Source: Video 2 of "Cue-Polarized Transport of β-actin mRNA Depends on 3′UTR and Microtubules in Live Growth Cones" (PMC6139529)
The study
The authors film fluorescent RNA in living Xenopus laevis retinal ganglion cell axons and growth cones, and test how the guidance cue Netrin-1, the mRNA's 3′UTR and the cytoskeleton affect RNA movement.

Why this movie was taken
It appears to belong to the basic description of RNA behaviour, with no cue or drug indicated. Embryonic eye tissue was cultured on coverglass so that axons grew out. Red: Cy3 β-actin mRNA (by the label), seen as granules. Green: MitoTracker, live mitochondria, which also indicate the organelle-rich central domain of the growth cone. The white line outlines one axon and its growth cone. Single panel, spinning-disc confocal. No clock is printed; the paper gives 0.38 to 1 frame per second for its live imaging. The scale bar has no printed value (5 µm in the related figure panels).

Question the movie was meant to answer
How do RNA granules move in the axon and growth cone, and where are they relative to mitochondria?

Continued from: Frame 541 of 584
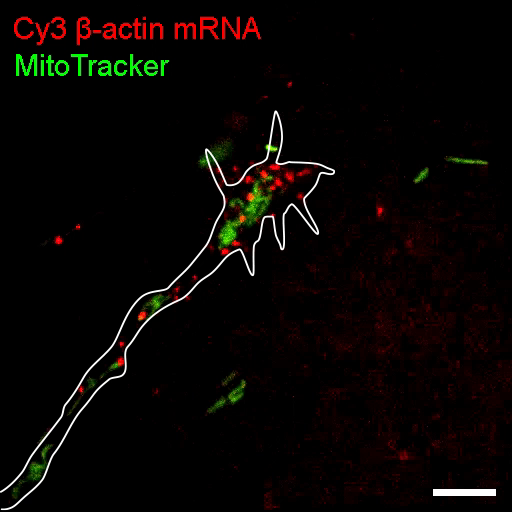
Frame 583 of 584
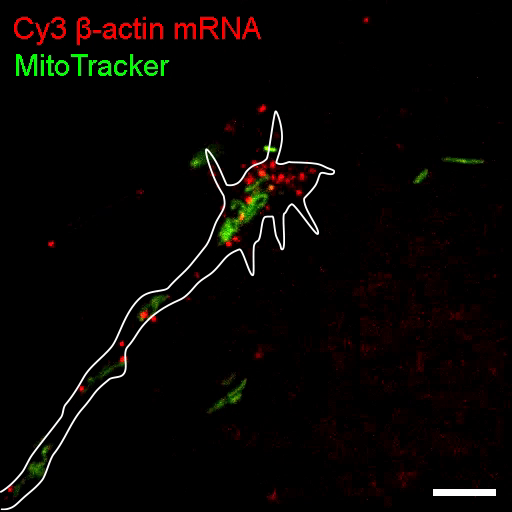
Motor transport past a stalled RNA granule is clearest in the neighbouring process. Two granules already beyond the stalled bright one run on toward the growth cone in succession, and a third enters from behind, overlaps it, passes it and covers about 12 µm (5 µm bar) in nearly even steps, while the stalled one slips only about 1 µm rearward late. Brief overlap makes an identity swap possible, but the steady pace strongly favours a motor over diffusion.

In the axon, the granule just delivered to the rear of the central mitochondria advances another 0.7 µm, mostly early, then holds there, as capture would predict. Behind the neck, the rearward traveller reaches the front of the nearest swelling and becomes hard to follow while a dim granule stays in place; another granule newly appears beside that swelling's mitochondrion, its source uncertain.

The brightest central granule persists to the end, as do leading-edge granules, though the front now holds a smaller share of the growth cone's RNA than at the start. Over this movie, axonal RNA moves both ways in individually controlled runs; in the growth cone, most is retained regionally. Proximity to mitochondria is common but usually temporary, and not required for transport or retention.

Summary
The retinal ganglion cell axon moves RNA granules both ways while holding most in place. No clock is printed; at 0.38–1 frame per second, 584 frames would span roughly 10–26 minutes if every acquisition is shown. Distances assume a 5 µm bar.

Early on (frames 9–51), one granule left the growth cone neck and ran about 12 µm rearward, while most shaft granules only crept. By frame 123, two granules running in opposite directions met and passed beside a mitochondrion, which suggests kinesin- and dynein-type motors on microtubules, although neither was labelled. The forward one had travelled up the shaft; it crossed the neck by frame 155 and settled near the front flank by frame 203. Its fastest stretch, about 0.4 µm per frame, would be 0.15–0.4 µm/s, a range that includes the roughly 10 µm/min (0.17 µm/s) reported for RNA in retinal axons (PMC5563073). A dim granule ran about 16 µm rearward between frames 395 and 443. A second delivery came from between the swellings at frames 503–541, meeting a granule that had just left the growth cone.

In the growth cone, mitochondria kept largely to the central domain, while RNA also occupied the mitochondria-poor front throughout. The front's share of growth-cone RNA signal fell from about half to about a quarter between frames 141 and 201 and did not recover. The brightest central granule drifted about 2 µm over the first 370 frames, then partly returned.

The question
The movie answers this partly. It shows clearly that granules alternate between confinement and directed runs, in both directions and independently of their neighbours (frames 43, 83, 123, 155, 443 and 541). RNA lies among the central mitochondria but also beyond them toward the leading edge (frames 1, 203, 369 and 583). Overlap with mitochondria is common in the shaft but usually temporary: granules arrive, pass or leave (frames 51, 83, 125, 245 and 367). Proximity is therefore required for neither movement nor regional retention. The movie cannot establish attachment, motor identity, local translation or how often each behaviour occurs, because this is one axon, some tracks cross, and the RNA's identity is uncertain.

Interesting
1. Beyond the growth cone, a granule kept its place at a mitochondrion's rear tip during several advances (frames 303–460), whereas another moved with a mitochondrion and then parted from it (frames 255–300). The first may be hitchhiking, although a shared track could look the same. In retinal axons RNA granules associate with late endosomes that often pause on mitochondria (PMC6333918), so an unlabelled endosome could link them. Confidence is low to moderate. Fast imaging with an endosome label, and acute disruption of candidate tethers, would test this.

2. Granules at the leading edge shift and regroup without the region emptying, yet RNA there thins lastingly after about frame 160. This could reflect dynamic capture on actin with inward flow, or retraction of the margin beneath the fixed outline; focus change is not excluded. Finer claims about clumping are weaker, because the whole field brightens abruptly at frames 19, 52, 124, 247, 368 and 491. Confidence is high for regional persistence, moderate for thinning and low for mechanism. Photoconversion would measure exchange, and acute actin or microtubule disruption with F-actin and membrane labels would test the anchor.

3. A few granules appear in filopodia, one lasting from about frame 245 and slipping about 1.3 µm toward the base by frame 449. Filopodia may receive RNA, which retrograde flow may return. Confidence is low to moderate because the outline is fixed and a short mitochondrion lies across the same filopodium, so a crossing process could hold the granule. A live membrane label with actin speckle imaging would show whether granules are inside and move with the flow.

